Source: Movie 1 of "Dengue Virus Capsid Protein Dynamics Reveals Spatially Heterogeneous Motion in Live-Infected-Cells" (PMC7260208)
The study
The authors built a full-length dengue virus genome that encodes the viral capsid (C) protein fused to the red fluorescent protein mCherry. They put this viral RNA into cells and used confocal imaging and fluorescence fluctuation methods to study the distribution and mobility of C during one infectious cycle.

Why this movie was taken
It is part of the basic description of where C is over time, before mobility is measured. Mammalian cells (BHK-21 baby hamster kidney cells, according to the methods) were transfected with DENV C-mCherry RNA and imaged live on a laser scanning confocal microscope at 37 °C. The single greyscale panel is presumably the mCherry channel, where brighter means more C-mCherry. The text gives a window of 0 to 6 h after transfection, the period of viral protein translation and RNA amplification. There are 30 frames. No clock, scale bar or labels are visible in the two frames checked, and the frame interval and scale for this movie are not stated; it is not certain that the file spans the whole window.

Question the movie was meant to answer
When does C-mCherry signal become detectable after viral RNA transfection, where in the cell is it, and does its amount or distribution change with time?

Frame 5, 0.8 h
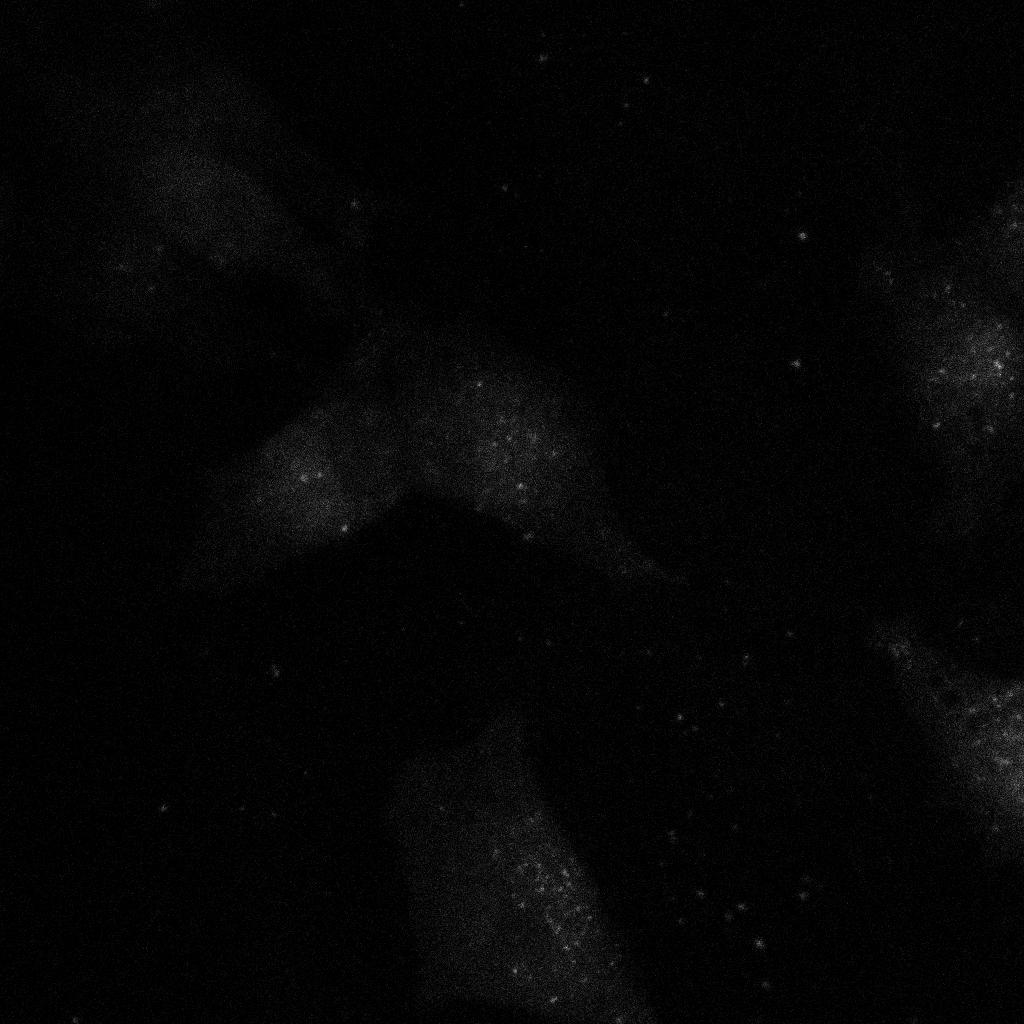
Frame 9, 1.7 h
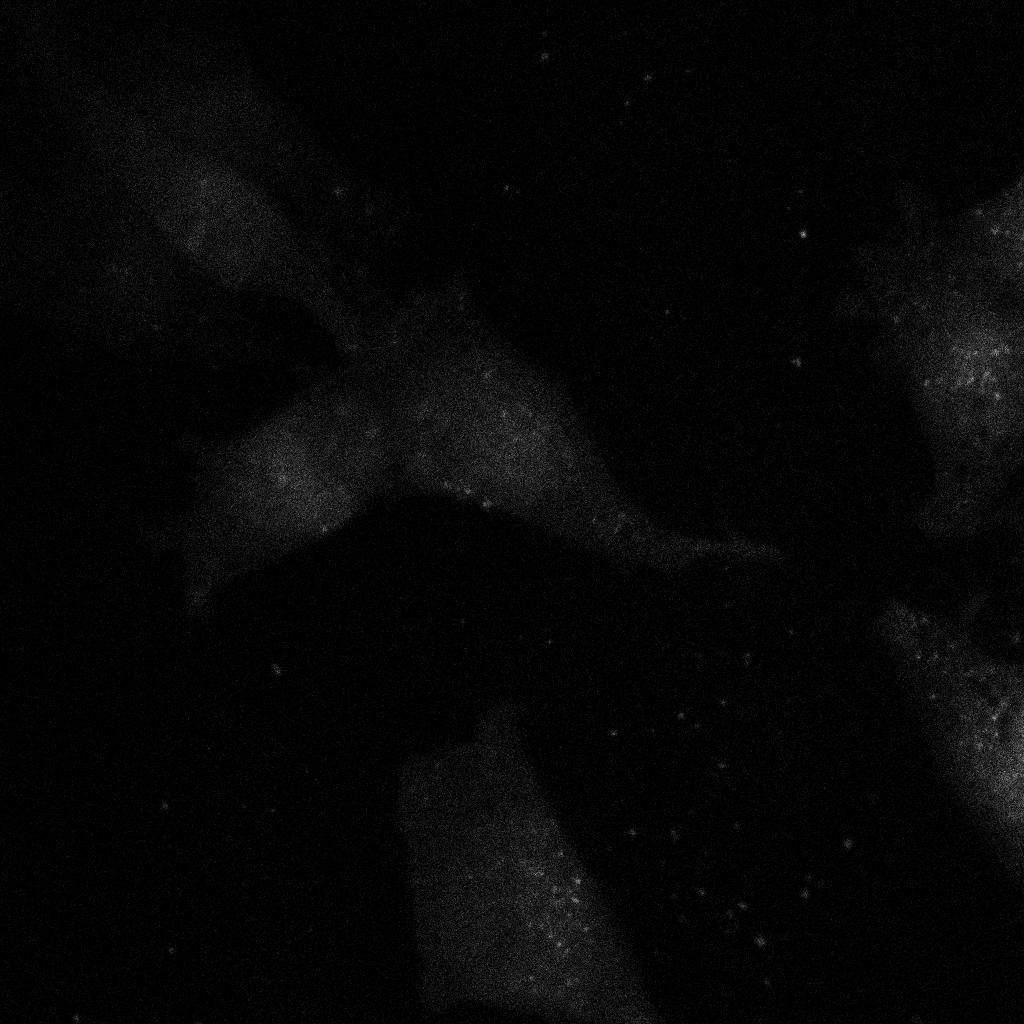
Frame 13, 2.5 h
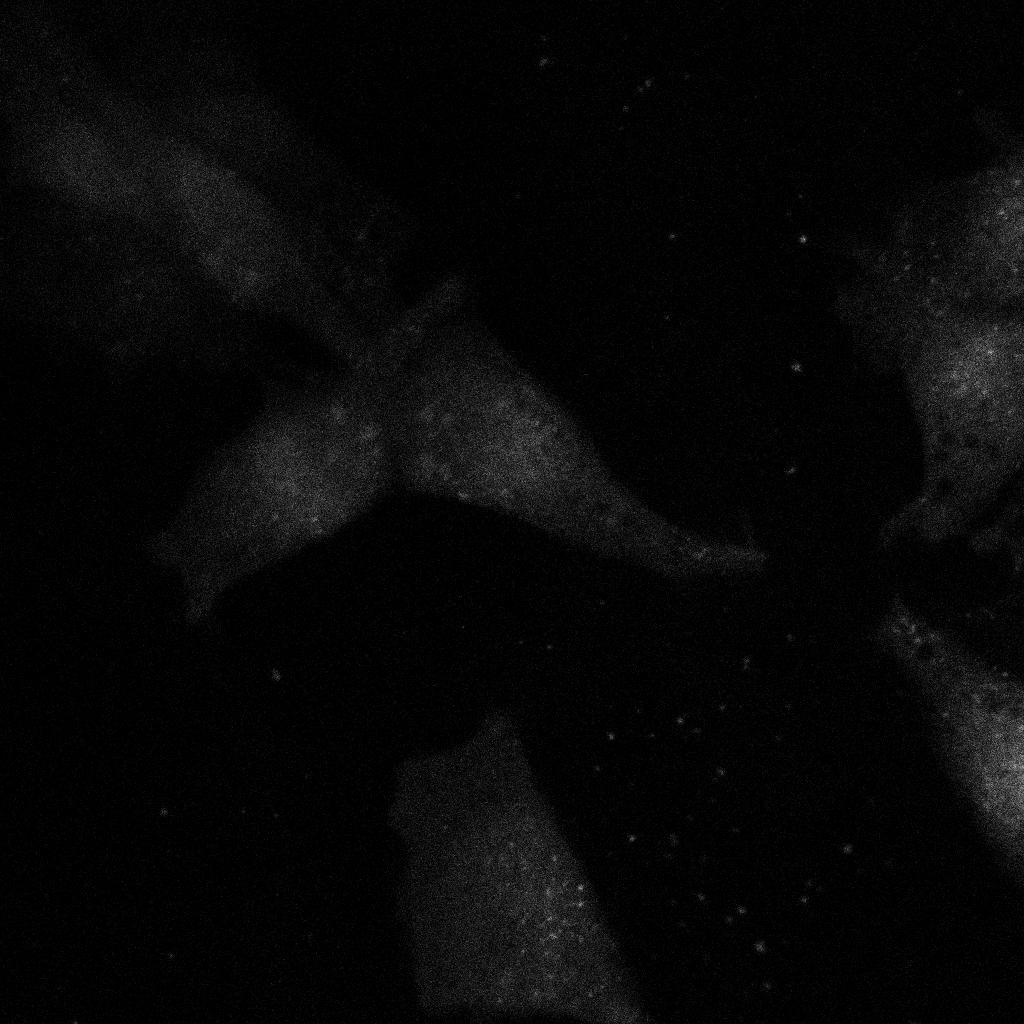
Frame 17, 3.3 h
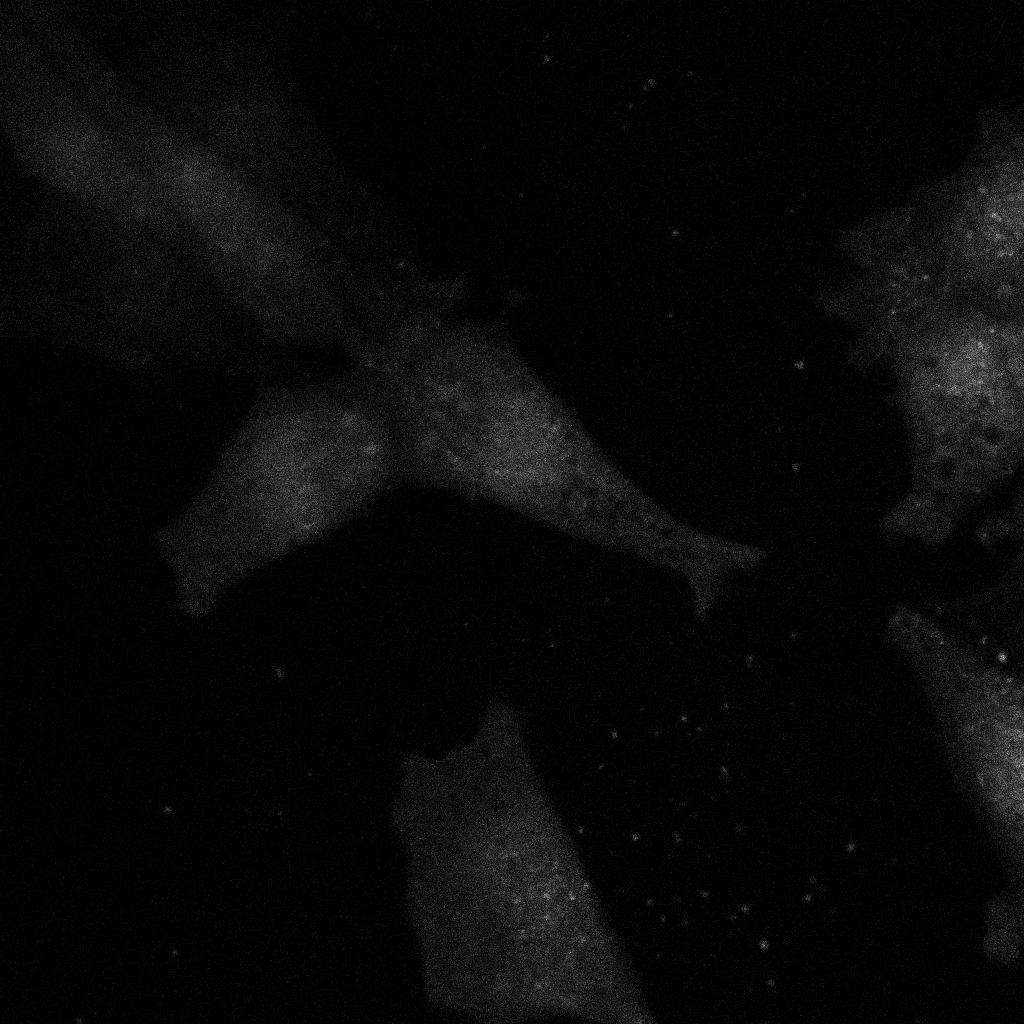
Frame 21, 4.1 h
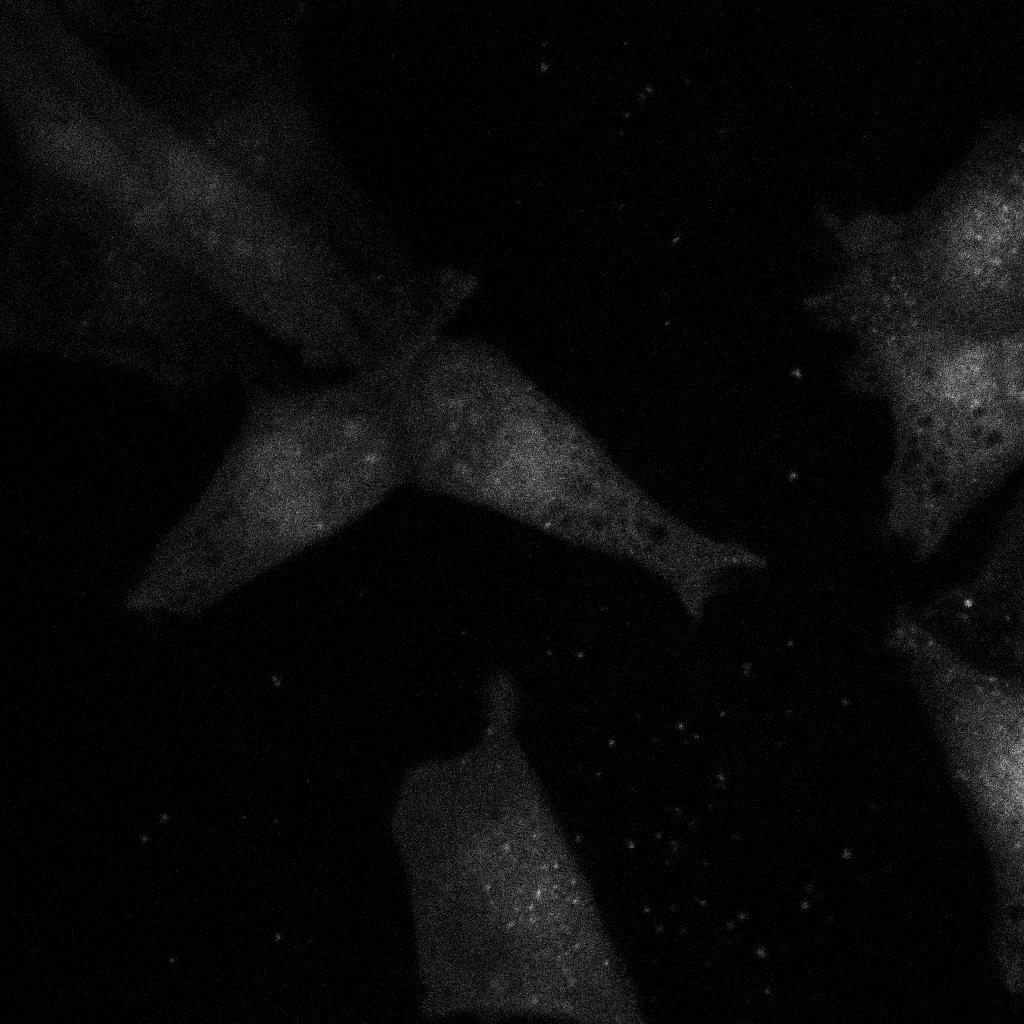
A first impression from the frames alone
Edge cell may collect a dish-bound particle and carry it inward. Seen: a bright particle keeps its place on the dish from early in the movie to 2.5 h and is gone at 2.7 h, when the cell's thin front has advanced almost to it. At 2.7-3.1 h bright puncta lie in that front, progressively further inside it. The notes treat dish particles as static references. Inference: the cell plucks the particle off the substrate and moves it rearward, on its surface or in an endosome. If the particle is a transfection complex, RNA delivery would be continuing hours after the nominal start, so infection would not be synchronous. With about 12 minutes between frames, the identity of particle and punctum is not proven, and the cell already held other puncta.

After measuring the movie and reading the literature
Edge cell may gather specks from the dish
All four tracked fluorescent specks lying close in front of one moving cell disappeared during the movie, against 3 of 60 elsewhere, and bright spots then appeared inside that cell after the two brightest losses, but the images are too far apart in time to prove that the cell took them in.

What would settle this is absent: faster imaging, depth, a membrane or RNA label, a second movie. The contact, the uptake and the cargo are therefore untested, and the claim concerns one cell.

The loss is real. The speck in front of the edge cell keeps its place and brightness through frame 13 and is at blank level from frame 14, while neighbouring specks stay. The visible margin did not reach it: 47 px before, 30 px after.

The link to spots inside the cell is weaker than the first reader implied. The frame 14 spot has less than half the speck's brightness. The frame 15 spot, about 77 px inward, matches; by frame 16 it is neither bright enough nor further in.

A second bright speck, missed by the first reader, gives better evidence. It is still through frame 21, 9 px nearer the same cell in frame 22, and gone in frame 23, when two bright spots lie inside, one almost in line. Two faint specks vanish together at frame 19 near a protrusion.

Counting all 64 tracked specks, 4 of 4 within 80 px of this cell were lost against 3 of 60 elsewhere; within 100 px it is 4 of 7 against 3 of 57. The comparison was made after seeing the event, and the losses are not independent. Near other cells only 1 of 11 was lost, so this is not a general habit here. One sharp loss occurred 109 px from any cell, so spontaneous detachment happens.

Bright front spots follow 2 of 2 bright losses, but 7 of 24 two-frame windows hold one, giving about 0.085 by chance. Equally bright spots lie deeper in the same cell before any loss.

I conclude that this cell probably caused the losses (0.8) and probably carried material inward (0.6). Detachment (0.2) and sweeping without retention (0.2) remain.

The specks' nature is open. They are there early and the target does not brighten, so viral product is unlikely. Detected dish specks rise from 37 to 55, consistent with settling. Imaging began straight after adding Lipofectamine, and I found no wash. Complexes or debris both fit. Unsynchronised mRNA delivery is already known.

None of the source paper's eight figures, nor the passages searched, shows this. The nearest work shows fibroblasts collecting sedimented diamonds. Only the setting is new. The practical lesson is that specks near a motile cell are unsafe as fixed references.

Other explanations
R1 Detachment into the medium, with unrelated puncta: about 0.2. For: 3 of 60 specks away from the cell also vanish, (505,191) sharply at 109 px from any cell; an out-of-focus blob (flux 1134, about a third of P1) appears in frame 14 only; 30-47 px gap. Against: 4 of 4 at one cell; P2's shift towards it.
R2 The cell dislodges or sweeps specks without keeping them: about 0.2. For: explains every local loss without needing the puncta, whose match is weak. Against: 2 of 2 bright losses are followed by a bright front punctum.
R3 Inner puncta are organelles or earlier particles arriving from the cell body. For: contrast up to 88 in this cell's body before any loss, two puncta in frame 23, one in frame 28 without a loss. Against: none above 40 in the front zone before frame 15. It fits R1 or R2 and probably explains the puncta of frames 14 and 16.
R4 Drift, focus, bleaching, display: below 0.02. Other dish specks hold position and brightness in the same frames, including (792,470) at 80 px or more from this cell.
R5 Specks are debris or reagent autofluorescence, not RNA complexes: open, and separate from collection. They are present at frame 5 and P1 does not brighten, so new C-mCherry is unlikely (inference).

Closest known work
Nearest, opened: PMC10937934. Fibroblasts probe sedimented microdiamonds with protrusions, take them up through lamellipodia and carry them inward, filmed at 15 min intervals. Same: sedimented specks, loss ahead of the cell, inward carriage. Differs: labelled actin and known particles, uptake confirmed in z. Left as new here: only the setting (unidentified specks, BHK-21 cell, viral RNA transfection, one cell).
PMC2518865 (opened): HPV-16 carried rearward on filopodia at 1.6 and 2.9 um/min, citing polyethylenimine-coated beads likewise; over 12 min that is about 19-35 um (arithmetic; scale here unknown). Differs: tracked virus, seconds resolution.
PMC5691206 (opened): migrating edge cells clear microparticles from the substrate.
PMC4169511 (opened): mRNA lipoplex delivery gives a spread of onset times between cells, so non-synchronous delivery is already known.
PMC5299216, PMC3791455 (abstracts only): bead moved rearward on a lamellipodium; macrophages lift surface-bound bacteria.

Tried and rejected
First drift estimate (14 px search) was noisy and replaced. Frame 14 punctum as P1: too dim. Frame 14 blob as P1 floating off: one frame, a third of the flux, neither accepted nor excluded. (968,615) is a spot at a cell edge, not a dish speck; (675,842) is a tracking break, in fact kept. P2 smear at frame 22 (width 2.78 against 2.48) is too slight to use; two other entries also show offsets of 9 px or about 9 px in that frame, probably wrong matches, so P2's shift rests on the picture too. Brightness match as proof of identity: weakened by the window test (7 of 24) and by bright puncta elsewhere in cells. Collection as a general behaviour of these cells: rejected, 10 of 11 near other cells stay. Searches found no direct case of lipoplexes captured on filopodia; that is limited to titles and abstracts.

